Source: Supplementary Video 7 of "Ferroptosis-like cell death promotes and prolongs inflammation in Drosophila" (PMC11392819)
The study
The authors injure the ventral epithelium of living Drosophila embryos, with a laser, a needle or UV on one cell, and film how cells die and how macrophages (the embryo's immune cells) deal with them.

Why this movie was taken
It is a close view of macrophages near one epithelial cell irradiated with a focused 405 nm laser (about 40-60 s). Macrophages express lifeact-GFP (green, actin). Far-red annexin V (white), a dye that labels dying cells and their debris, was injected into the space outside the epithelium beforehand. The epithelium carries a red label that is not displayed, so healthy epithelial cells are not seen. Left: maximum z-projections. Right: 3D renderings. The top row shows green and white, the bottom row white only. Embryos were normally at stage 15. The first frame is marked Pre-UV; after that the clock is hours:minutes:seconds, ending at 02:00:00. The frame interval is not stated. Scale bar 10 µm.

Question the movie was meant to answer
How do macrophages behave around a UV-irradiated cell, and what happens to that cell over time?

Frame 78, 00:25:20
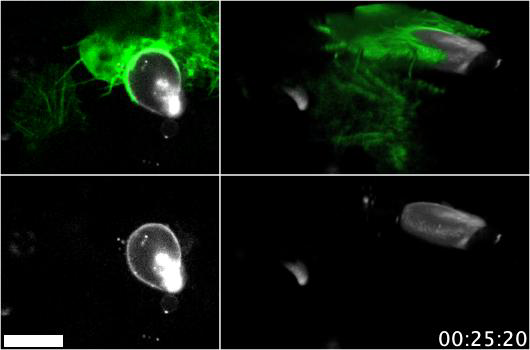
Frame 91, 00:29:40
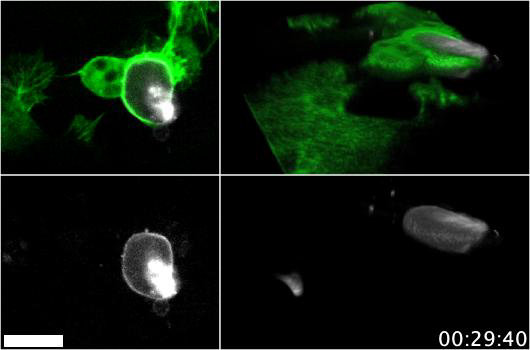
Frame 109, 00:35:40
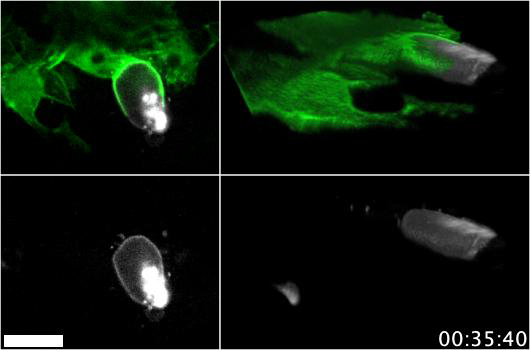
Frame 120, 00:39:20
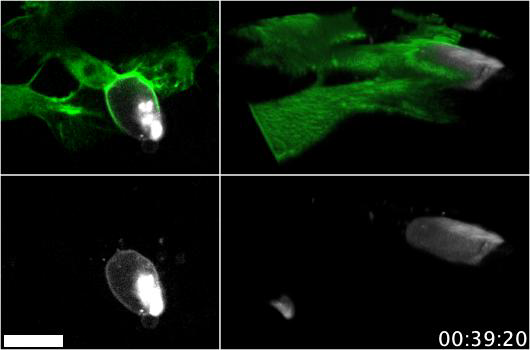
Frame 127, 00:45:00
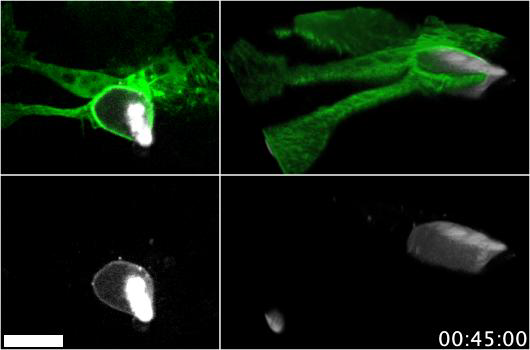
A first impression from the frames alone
The cup repeatedly stops at the compartment boundary. Seen: actin wraps the dim balloon, advances to the edge of the dense region near 28-31 min, recedes by 35:40, advances again by 45-49 min and partly reopens by 51 min. Inference: the boundary may be a mechanical stop, such as attachment to neighbours, or a change in surface ligand, membrane order or curvature. Repeated failure at one place suggests a property of the target and not a weak macrophage.

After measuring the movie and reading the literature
Macrophage cup slips back, then narrows at neck
In one filmed corpse, a macrophage wrapping a swollen dead cell reaches its dense end, slips back about 4 micrometres, returns, and later surrounds most of the dense material except a small ball beyond a narrow neck, so the dense material did not finally block it; the attachment to the skin layer and the tearing are already in the source paper.

Nothing here tests cause: the epithelium is not displayed, no tether was cut, and the retreat was measured in one corpse.

A UV-killed epithelial cell becomes a dim balloon with a dense annexin-labelled pole. The first reader saw the macrophage's actin cup stop repeatedly where balloon meets pole. The advance and retreat are real on the left flank: the lip went from 9 um to under 1 um of the tip by 28-30 min, slipped back to 5 um at 34-40 min and returned to about 1 um at 47-48 min (by eye). That rim is unsaturated, so display does not explain it. The reopening at 51 min is unsettled: the right lip also falls back, but beside saturated white, and the left value jumps.

Is the boundary the stopping place? In 4 of 8 flank-periods the lip lies within 1 um of the dense edge, in 2 it is short and in 2 past. On the left the edge is almost at the tip, so edge and tether cannot be separated. On the right the lip sat near 4 um while the dense edge moved; it advanced past the edge at 45-48 min. At 57-65 min actin surrounds most dense material and converges on a neck, with a small ball outside, in projection only. A lasting block at the boundary is thus not supported, but a temporary slow-down there is not excluded.

The retreat coincides with stretching of the left macrophage and the re-advance with arrival of a third. Lip and corpse length correlate at about 0.65 in a window chosen afterwards, but only 0.37 on the left overall, and at 28-29 min a long corpse was almost fully wrapped on that side. So stretch alone fits poorly. In Video 2 a macrophage leaves with the balloon and the dense pole stays; Video 4 does not show this and Video 8 cannot be scored.

The source paper already reports tethers, incomplete envelopment, scars and wrestling macrophages; Fig. 5a charts what appears to be this corpse but skips 30-60 min. Cups on budded yeast also advance, retract, wait and sever at necks. What remains new is a timed retreat in one soft, attached corpse.

I favour tether plus pulling by several macrophages, at 0.5, with neck arrest, boundary slow-down and macrophage fluctuation each at 0.15.

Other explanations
1. The dense/dim boundary stops the cup (surface ligand, lipid order). For: 4 of 8 flank-periods lie within 1 um of the dense edge (3 of 4 on the left). Against: left plateau 4.4 um short, right lip past it at 45-48 min, dense material later surrounded. As a temporary slow-down it is not excluded. 0.15.
2. Concave-neck arrest alone, as on budded yeast. For: neck at 57-65 min, waist in Video 2. Against: no neck visible at the 34-40 min left plateau. 0.15.
3. Macrophage fluctuation or exchange, no target property. For: retreat and re-advance coincide with macrophage changes; Fig. 5a shows exchange. Against: the open side stays at one pole. 0.15.
4. Display, rotation or focus artefact. For: saturation near the dense mass; the 51 min event is unreliable. Against: the left retreat is on a dim, unsaturated rim and is seen by eye through many frames. 0.05.

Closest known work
PMC11392819 (source, opened): tether, incomplete envelopment, tearing, macrophage exchange. Missing: the lip retreat and its position.
PMC3022777 (opened by passages), nearest outside paper: Dictyostelium cups on budded yeast pass the neck, retract to it, wait, advance again, or sever the particle. Same: advance-retreat-advance and narrowing at a neck. Differs: rigid two-lobed yeast, amoeba, in vitro, halts at the neck. Left as new: a timed retreat of about 4 um on one soft, dying cell in a living fly.
PMC12869388 (preprint model, opened by passages): soft targets are bitten, pushed or engulfed; fixing a patch of target changes the outcome. Simulation with vesicle and lymphoma comparisons.
Rollins et al. 2025, cited there, on target adhesion limiting phagocytosis and promoting trogocytosis: title only, not available; likely close.
Abstract only: PMC12716991, PMC8585483, PMC7262594.

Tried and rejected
Contour kymographs in checks failed (panel offset; outline collapsed on the dense mass), and a check's hull included the pale vesicle; superseded by a check. Blob segmentation did not isolate the ball, and Video 2 balloon tracking switches objects after frame 103; both judged by eye. Lip measure discarded from frame 139 on. My first version said the reader's refutation was 'largely met' and that the lip passed the dense edge at 50-56 min; both are withdrawn: half the periods lie at the edge, and that offset came mainly from the edge moving. A pure, lasting boundary stop is rejected.

